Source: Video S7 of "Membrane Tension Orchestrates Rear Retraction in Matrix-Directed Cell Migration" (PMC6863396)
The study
The authors film human cancer cells migrating in a 3D cell-derived matrix (fibrous matrix laid down by fibroblasts, which are then removed) and ask how the back of a moving cell is pulled forward, looking at the plasma membrane, caveolae (small membrane invaginations) and the actin cytoskeleton.

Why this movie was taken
To disturb actin locally and acutely. A2780 ovarian cancer cells express eGFP-Lifeact (green, labels F-actin) and mCherry-caveolin-1 (magenta, a major caveolae component). The medium contains 50 µM caged cytochalasin D, an actin-disrupting drug that is inactive until illuminated. At about 30 s a 405 nm laser scans a 5 x 5 µm region (yellow box in the movie; not visible in the first and last frames) placed outside the cell, within about 10 µm of its rear. Single panel, spinning disc confocal; the printed clock runs from 0 to 600 s over 21 frames, so about 30 s apart if evenly spaced. No scale bar is seen in the frames checked.

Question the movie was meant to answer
After local release of the drug, do the F-actin signal, the caveolin-1 signal or the cell's shape and position change, and if so where and when?

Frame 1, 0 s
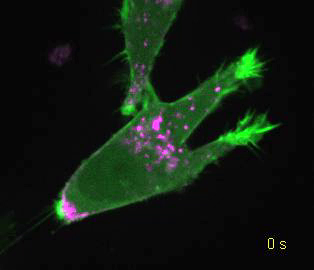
This A2780 cell is polarised for migration, with actin assembly concentrated at its front and a compact cap of caveolin-1 and F-actin at its rear. Lifeact is brightest in the spiky tips of two forward protrusions, where polymerising filaments probably push the membrane out along the unlabelled matrix. A thinner F-actin cortex outlines the body. At the rear, dense caveolin-1 lies against a small, bright F-actin patch at the outermost edge, and thin fibres trail behind it, probably retraction fibres left as the cell advanced. The large, dim, puncta-free region in the back half is probably the nucleus. The caveolin-1 puncta ahead of it are probably Golgi and endosomal pools rather than surface caveolae. A second cell touches this one along its upper side.

In other cells, myosin pulling on cortical actin helps retract the rear, while caveolae flatten when membrane tension rises and can organise signalling to actin. Cytochalasin D caps filament barbed ends and blocks their growth, so uncaging it just behind the cell tests whether the rear needs continuing actin assembly to keep its caveolin-1 cap and move forward. The drug is still caged, so this is the baseline; one frame cannot show whether the rear is advancing.

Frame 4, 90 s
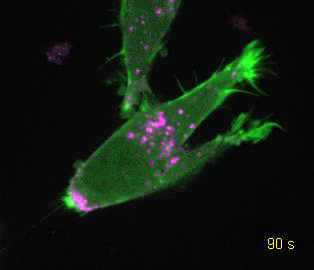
The cell's rear is still moving forward a minute after the drug was uncaged at 30 s, but more slowly, and the actin cortex is probably starting to weaken in places. The rear gained about 1.3 µm in all, judged against the 5 µm target: about 0.65 µm before the pulse, but only about 0.2 µm in the last 30 s. It carried its caveolin-1 cap and bright F-actin patch along. The cap dims by about a seventh, too little to interpret yet, and the patch is lumpier but holds its signal.

A bump on the rear flank, already present at the pulse, has swollen into a rounded bleb. Small blebs also appear on the neighbouring cell, and Lifeact in the lower protrusion breaks into dimmer clumps, with about a third of its starting signal left. Blebs form where internal pressure lifts membrane off a weak cortex, so cytochalasin D has probably begun capping filaments. It would diffuse well beyond the target within seconds, though spontaneous turnover or light stress could contribute. The upper protrusion keeps its spikes, so actin loss is partial and uneven.

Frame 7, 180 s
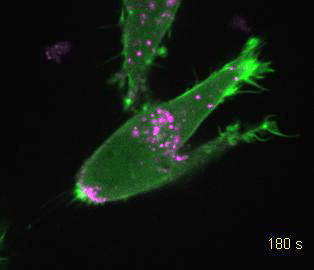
The rear keeps moving forward despite the drug, but its caveolin-1 cap is thinning before its F-actin does. The rear edge advances steadily by about a twentieth of the cell's length while the upper protrusion's tip stays nearly in place, so the cell shortens from behind. The cap is still compact at 180 s, yet it has lost about a third of its starting signal, while the central caveolin-1 puncta show no lasting loss, which argues against bleaching alone. The F-actin patch travelling with it is only slightly smaller. The stronger slowing in the last note did not persist, although the rear has not regained its speed from before the pulse.

The rear-flank bleb shrinks by 120 s and is gone by 150 s, leaving a smooth edge. Blebs normally retract when a new contractile cortex assembles beneath them, so local actin assembly probably persists or recovers. Elsewhere actin still looks compromised: the lower protrusion thins into beaded clumps, fine spikes along the upper flank disappear, and the neighbour keeps blebbing. Thin, fast-turnover structures may be most affected, although ordinary turnover could contribute.

Two caveolin-1 puncta advance about 2 µm into the upper protrusion, outpacing the main cluster, probably as vesicles carried along microtubules.

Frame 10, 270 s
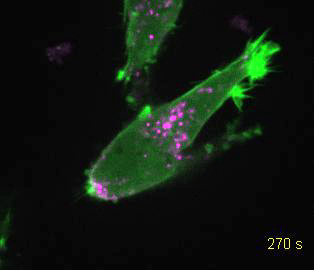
The cell is committing to one front while its rear keeps coming forward with a weakening cortex. F-actin at the upper protrusion's tip condenses into a dense, bright mass from 210 s, with new spikes reaching slightly beyond the old edge, and a neighbouring spike cluster becomes a distinct star. The lower protrusion loses its curling fibres, beads and fades, although drifting out of focus could add to the dimming. Protrusions commonly compete for actin and its regulators, so this loss need not be a drug effect. Cytochalasin D can also clump actin, but the fresh spikes favour renewed assembly.

The rear advances about another twentieth of the cell's length. New small blebs rise on its upper flank at 210 s and 270 s, with a small lump on the lower side at 270 s, so the earlier healing did not end the blebbing. The rear F-actin patch loses about a third of its signal. The caveolin-1 cap keeps thinning and sheds a few puncta inward, so it is loosening but has not dispersed.

The neighbour's blebs largely disappear by 240 s as its tip dims and withdraws. A bright F-actin patch builds on this cell's flank near the former contact, probably a local protrusion.

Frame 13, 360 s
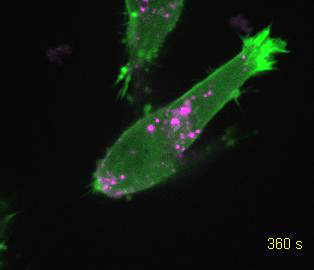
The cell now concentrates actin assembly in one leading tip, while its rear machinery thins and the rear advances more slowly. The dense Lifeact mass at the upper protrusion opens by 360 s into a broad fan of thick spikes, its edge slightly further forward. The star-shaped spike cluster beside it shrinks to a nub, and the lower protrusion nearly disappears, which fits continued competition for actin, although focus may contribute.

The rear advances only about a thirtieth of the cell's length, and its F-actin patch loses about half its signal, mostly after 300 s. Small blebs keep rising on both rear flanks at 330 s and 360 s, so the cortex there is probably still weak. The caveolin-1 cap loosens into separate puncta, some lying inward from the edge, perhaps through internalisation. Bleaching alone would not rearrange it, and the central caveolin-1 puncta lose much less signal, some of them merging into brighter clusters. Delayed drug action is possible, but the robust front argues against cell-wide actin loss.

The flank patch I called a probable protrusion rounds up and dims, so it was more likely a bleb or contact remnant. The neighbour blebs again briefly at 330 s, and its tip grows new spikes.

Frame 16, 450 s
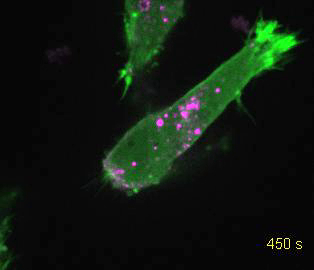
The cell now moves forward as a unit: its rear speeds up again while F-actin at the rear continues to thin. Rear and leading tip each advance about a twentieth of the cell's length, and the central caveolin-1 clusters move the same way, so the cell translocates with little further shortening. Half of the rear's advance falls in one burst between 390 s and 420 s. The slowing in my last note was therefore temporary.

The Lifeact patch shrinks to a faint remnant by 420 s, about a fifth of its starting signal. Caveolin-1 becomes a thin band along a broader, blunter rear edge, with a few puncta inside, and the rear now holds only about two-fifths of its starting caveolin-1 signal, so the cap has continued to disperse. A cluster of small blebs stands on the lower rear corner at 450 s, consistent with a weak cortex. A dense F-actin patch is evidently not needed for advance at this moment. Residual cortical actomyosin, pull from the front or elastic recoil could drive it.

The leading fan splits into spiky lobes, and a thin fibre lengthens from the flank nub, so actin assembly probably remains active there. The small flank remnant is gone by 450 s.

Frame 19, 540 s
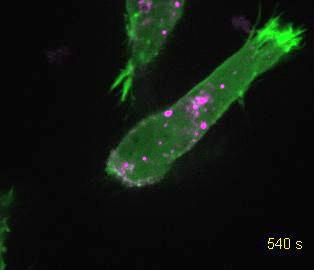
The rear keeps creeping forward with little F-actin behind it, while the cell body flows ahead faster. Caveolin-1 puncta throughout the body shift forward by about a twenty-fifth of the cell's length; the rear edge gains only about half as much, and slows through the interval. A bleb persists on its lower side until about 510 s and then disappears, smoothing the contour, so the cortex there has probably resealed. Caveolin-1 remains as a thin continuous band there, with a puncta cluster just inside, so the cap is remodelled rather than wholly lost. The small F-actin patch at the rear's outermost corner stays weak: it fades further by 510 s and is back near its 450 s level by 540 s, which looks more like turnover than recovery.

At the front, F-actin leaves the fan's lower base, condenses by 510 s, then splays into spikes again with little net advance. The flank fibre I took as active growth collapses to a stub by 480 s, so it was transient; its nub barely moves while the body passes, suggesting a matrix attachment. The neighbour extends two longer spikes, showing actin assembly there too.

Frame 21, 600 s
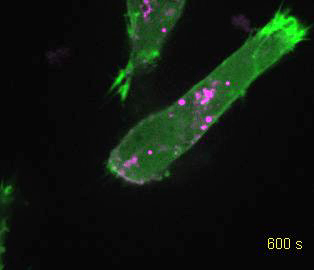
The rear is now nearly stalled while the cell's contents and front keep moving forward. Its edge gains only about a hundredth of the cell's length, whereas most caveolin-1 puncta shift about a thirtieth. Those just inside the rear move with them, so internal flow is outrunning retraction. The corner F-actin patch flickers brighter at 570 s and fades back by 600 s, staying at about a fifth of its starting signal. Caveolin-1 still lines the edge as a thin band.

Another small bleb-like knob appears on the lower rear flank, perhaps where the cortex is still weak. At the front, F-actin condenses into thick bundles, then splays into a spiky arc slightly further forward. The neighbour builds a new F-actin patch at its tip.

Overall, the rear lost most of its F-actin patch and its compact caveolin-1 cap, yet advanced in bouts before nearly stopping. Weaker retraction fits cytochalasin D, but earlier slowing reversed, and with no undrugged cell in this movie the cause stays open.

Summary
This A2780 cell migrates by assembling actin at its front while its rear follows, tapered and capped by caveolin-1 and F-actin (0 s). After uncaging at about 30 s, the rear kept advancing, more slowly than before the pulse, and small blebs rose and healed repeatedly on its flanks (90, 210, 270, 330–510 and 600 s). The caveolin-1 cap stayed compact through 180 s but had already lost about a third of its signal; the rear F-actin patch held until about then and fell mainly from 240 to 420 s. Meanwhile the lower protrusion broke up and the cell concentrated F-actin in one spiky front (210–360 s), probably through competition for shared actin regulators. By 450 s the rear was blunter, with a thin caveolin-1 band, inner puncta and a trace of F-actin, yet had just advanced in a fresh bout. By 600 s it had nearly stalled, while the front and internal puncta continued forward. Overall the rear advanced about 7 µm, a quarter of the cell's starting length, and the leading tip about a fifth. Residual contractility, front pull or elastic recoil could explain advance without a dense patch.

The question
All three changed, so the movie describes the response clearly, but it only partly answers whether the drug caused it. Rear caveolin-1 fell first, steadily from the start to about two-fifths by 450 s, going from a compact cap (0–180 s) to loose puncta (360 s) and a thin edge band (450–600 s). Rear F-actin fell later, to about a fifth by 420 s (compare 180, 270, 360 and 450 s), and stayed low. The rear moved about 0.65 µm in the 30 s before the pulse, typically 0.3–0.5 µm per 30 s through 270 s, surged at 390–450 s and slowed to about 0.1 µm per 30 s at the end. Frontal F-actin roughly doubled, so loss was not cell-wide. Bleaching alone does not fit: central caveolin-1 changed little until about 330 s and Lifeact in the body did not fade. In a companion movie, another cell's cap stayed compact for 270 s of migration before treatment. Rear caveolae can persist for hours in these cells, and a model of the rear predicts that disturbing F-actin disrupts caveolae (PMC7984637), so a drug effect is plausible. The movie still has almost no pre-drug baseline and no control with light but no caged drug, and focus drift and the reversible slowing complicate attribution.

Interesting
1. Caveolin-1 starts leaving the rear before the F-actin patch visibly shrinks. The drug might cut contractility or raise membrane tension before filaments disappear, or the cap might have been declining already. The order is fairly clear, its cause uncertain. Film several minutes before uncaging, with and without caged drug, and co-label cavin-1 to follow true caveolae.

2. The rear changes from pointed to broad as its cap thins, and puncta just inside it later outrun the edge (450–600 s). Weaker cortical contraction or altered membrane tension could cause both. The shape change is clear, the mechanics a guess. Measure tension with Flipper-TR and image myosin II, with and without drug.

3. One protrusion disappears while the other builds a larger actin front. This could be competition, or greater drug sensitivity of the thinner protrusion. I am moderately sure of the loss, since focus may contribute, and unsure of its cause. Take z-stacks, film undrugged two-pronged cells, and uncage beside either protrusion.

